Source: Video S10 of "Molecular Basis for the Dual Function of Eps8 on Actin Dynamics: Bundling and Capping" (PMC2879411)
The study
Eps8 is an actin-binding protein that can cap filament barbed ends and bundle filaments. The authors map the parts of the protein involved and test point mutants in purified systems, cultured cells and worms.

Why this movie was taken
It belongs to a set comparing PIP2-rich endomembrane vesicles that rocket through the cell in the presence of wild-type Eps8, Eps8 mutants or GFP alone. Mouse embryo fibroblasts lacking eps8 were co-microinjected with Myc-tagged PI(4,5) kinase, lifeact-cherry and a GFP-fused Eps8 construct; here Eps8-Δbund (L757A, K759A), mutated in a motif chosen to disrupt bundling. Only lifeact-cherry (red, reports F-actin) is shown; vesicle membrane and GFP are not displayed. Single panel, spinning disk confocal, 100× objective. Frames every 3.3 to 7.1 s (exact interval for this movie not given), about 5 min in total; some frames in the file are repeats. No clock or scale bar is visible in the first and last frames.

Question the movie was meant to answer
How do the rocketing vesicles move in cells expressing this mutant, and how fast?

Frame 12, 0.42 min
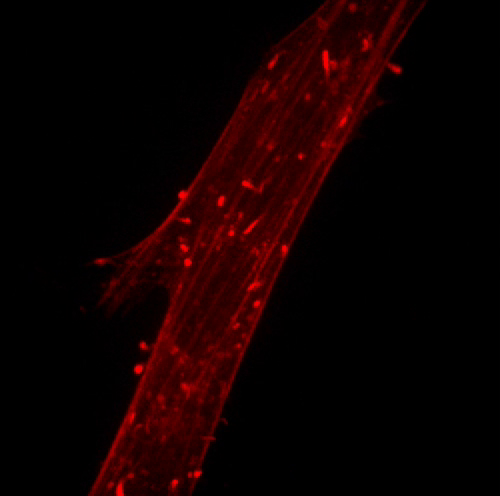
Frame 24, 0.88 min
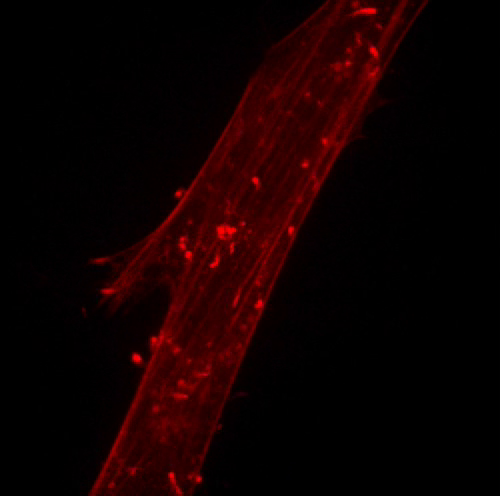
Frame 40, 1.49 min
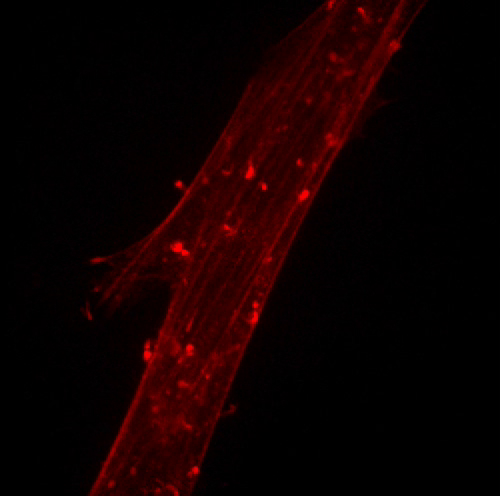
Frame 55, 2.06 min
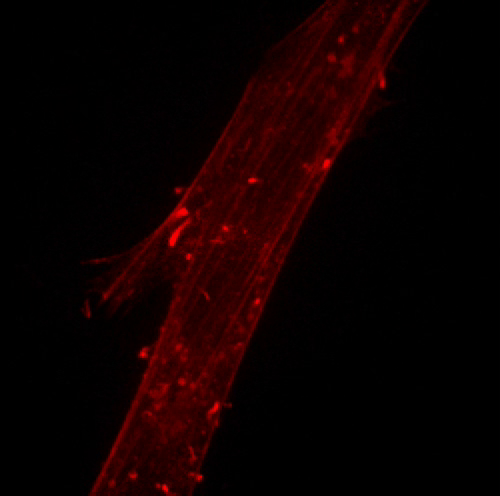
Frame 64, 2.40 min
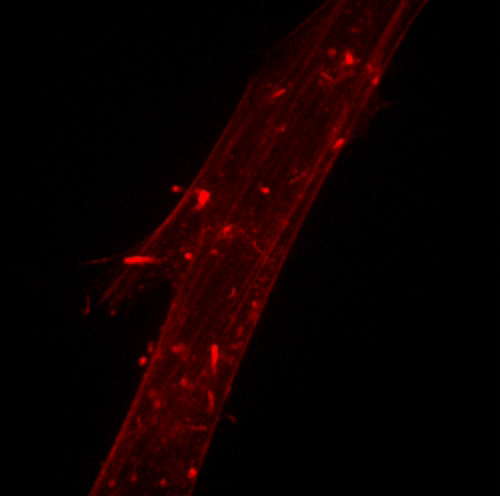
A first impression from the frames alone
A nearly tailless cortical spot keeps moving one way for over two minutes and seems to speed up gradually. The compact F-actin spot moves steadily up the margin from about 0.4 to 2.7 min with little or no long tail. Rough position comparison suggests its pace over the last half minute is about one and a half times its initial pace. It then leaves the cables and projects outward. The notes report slow creep but not acceleration. Most comets turn or change heading within tens of seconds, so this directional persistence is unusual. Possibilities include a vesicle squeezed in a cable-bounded channel with a very short tail, myosin or cortical-flow transport, or rising actin assembly against falling drag as the cables diverge.

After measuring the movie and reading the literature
Slow actin comet steered along the cell edge
A small, slow, actin-rich blob, probably a vesicle, meets the cell's edge, turns and follows it for about two minutes, at first picking up speed and then slowing as it pushes out of the cell; comets in a control cell and another mutant cell also follow the edge, but not all of them speed up.

What cannot be settled comes first. The movie shows only F-actin in one plane, so the vesicle, the force and the reason for the speed change are inferred. The full sequence was seen once, in one cell.

The spot is real and single. On 89 unique frames it draws one unbroken kymograph line. From frame 12 to 79 it moves 151 px net in 153 s, straightness 0.945. Its history identifies it as a comet. In frames 4-7 it is a rod that crosses the inner cable, meets the outer one and turns. In frames 67-76 it crosses the outer cable as a head with a tail and projects outward. Features beside its path hardly move, so cortical flow does not carry it. Myosin transport in the middle segment is unlikely but untested.

It speeds up from 0.71 to 1.22 px/s and slows to 1.01 as it leaves. The trend is significant in a window picked afterwards (p = 0.008) but marginal overall (p = 0.06), and much of it is an early jump. Irregular timing is unlikely: other comets are slower in that interval. Diverging cables are contradicted: spacing falls from 14 to 10 px as speed rises, though both drift with time.

'Nearly tailless' is too strong. The body is short (median 12.4 px against 17.6 px) and slow (1.07 against 2.04 px/s); length and speed rise together across tracks (rho 0.48). Baculovirus comets show the same link.

Following the edge is not special to this spot or mutant. A thick comet follows the opposite margin for 109 s. In the GFP-only movie a comet meets the margin, turns and follows it, and in the Δcap movie comets run along the edge: 2 of 4 other movies confirmed by eye. Speeding up is not a rule: 7 of 14 screened margin runs end faster than they began, and the compact GFP-movie comet slows from 1.7 to 0.65 px/s. Whether edges steer comets more than chance was not tested.

The paper pools velocities in Figure S7B and, in what I examined, does not describe single tracks or edge guidance. Actin-propelled bacteria reaching the membrane and entering protrusions are known. I judge this an ordinary slow comet steered by the edge (about 85%), a new case of a known kind, with low interest. A membrane marker, a pixel size and Arp2/3 or myosin II inhibition would settle it.

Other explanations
1. Falling drag as the cables diverge (about 5%). Against: cable spacing falls from 14 to 10 px in frames 12-61 while speed rises (rho -0.91, 36 time points of one track; both drift with time, so this refutes divergence but does not show that narrowing causes the rise).
2. Cortical flow (below 3%). Against: stationary features beside the path.
3. Myosin-driven transport along a cable (about 7%). For: slow, steady, parallel to the cables. Against: enters and leaves across the cables with comet shape and switches sides of the channel. Not excluded for the middle segment; a myosin inhibitor test cannot be run here.
4. Several successive spots, or repeated frames (below 2%). Against: one continuous line on unique frames.
5. Irregular frame interval (below 5%). Against: other mobile tracks have lower median speed in unique frames 24-40 (1.5 and 1.3 px/s), where the spot is faster.
6. Height change altering projected speed (about 10% as a contributor). Cannot be tested in one plane.
7. Ordinary speed fluctuation: compatible with the best explanation. 20 of 28 other tracks (71%) change speed 1.5-fold or more between first and last thirds (linking errors inflate this).

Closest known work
Nearest: PMC3891563 (opened at keyword passages): baculovirus actin comets in fibroblasts; tail length rises linearly with speed (Pearson 0.87, n=111, Fig. S1E). Same: short goes with slow. Differs: virus; no margin guidance in the passages read.
PMC11796396 (opened at passages): actin-propelled Rickettsia pushed against the plasma membrane and into protrusions with tails kept. Same: arrival at the edge, exit as a protrusion. Differs: bacteria; no minute-long margin run seen in the passages.
PMC3728924 (opened at passages): review; cortical actin and tension oppose protrusion by motile bacteria. Differs: bacteria and cell junctions.
PMC2699634 (opened at passages): Listeria speed varies greatly between bacteria, partly set by the surface nucleator pattern. Differs: bacteria in extract.
PMC3236215 (opened at passages): Listeria comets, citing earlier work that dominant-negative dynamin2 shortens and slows PIP5K-induced comets. Differs: no edge guidance.
Left as new: only the description of a PIP5K-induced comet turning at the edge and following it, in a few examples; earlier reports outside the searchable set cannot be ruled out.

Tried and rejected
Spot relay, repeated frames and timing error: rejected. Cortical flow: rejected. Diverging cables: contradicted. Uniqueness of persistence: rejected; a thick comet follows the opposite margin of this cell for 109 s, straightness 0.98, at 1.81, 2.36, 2.71 and 2.27 px/s by quarter. Mutant-specific guidance: rejected, as it occurs in S11 and S12. Consistent acceleration at the margin: not supported, 7 of 14. A GFP-movie downward track (from frame 61) is unreliable, because its links jump between objects, yet it is one of the 14 screened runs. Two patch references lost their targets and were not used. No µm/s conversion, because no pixel size was found.

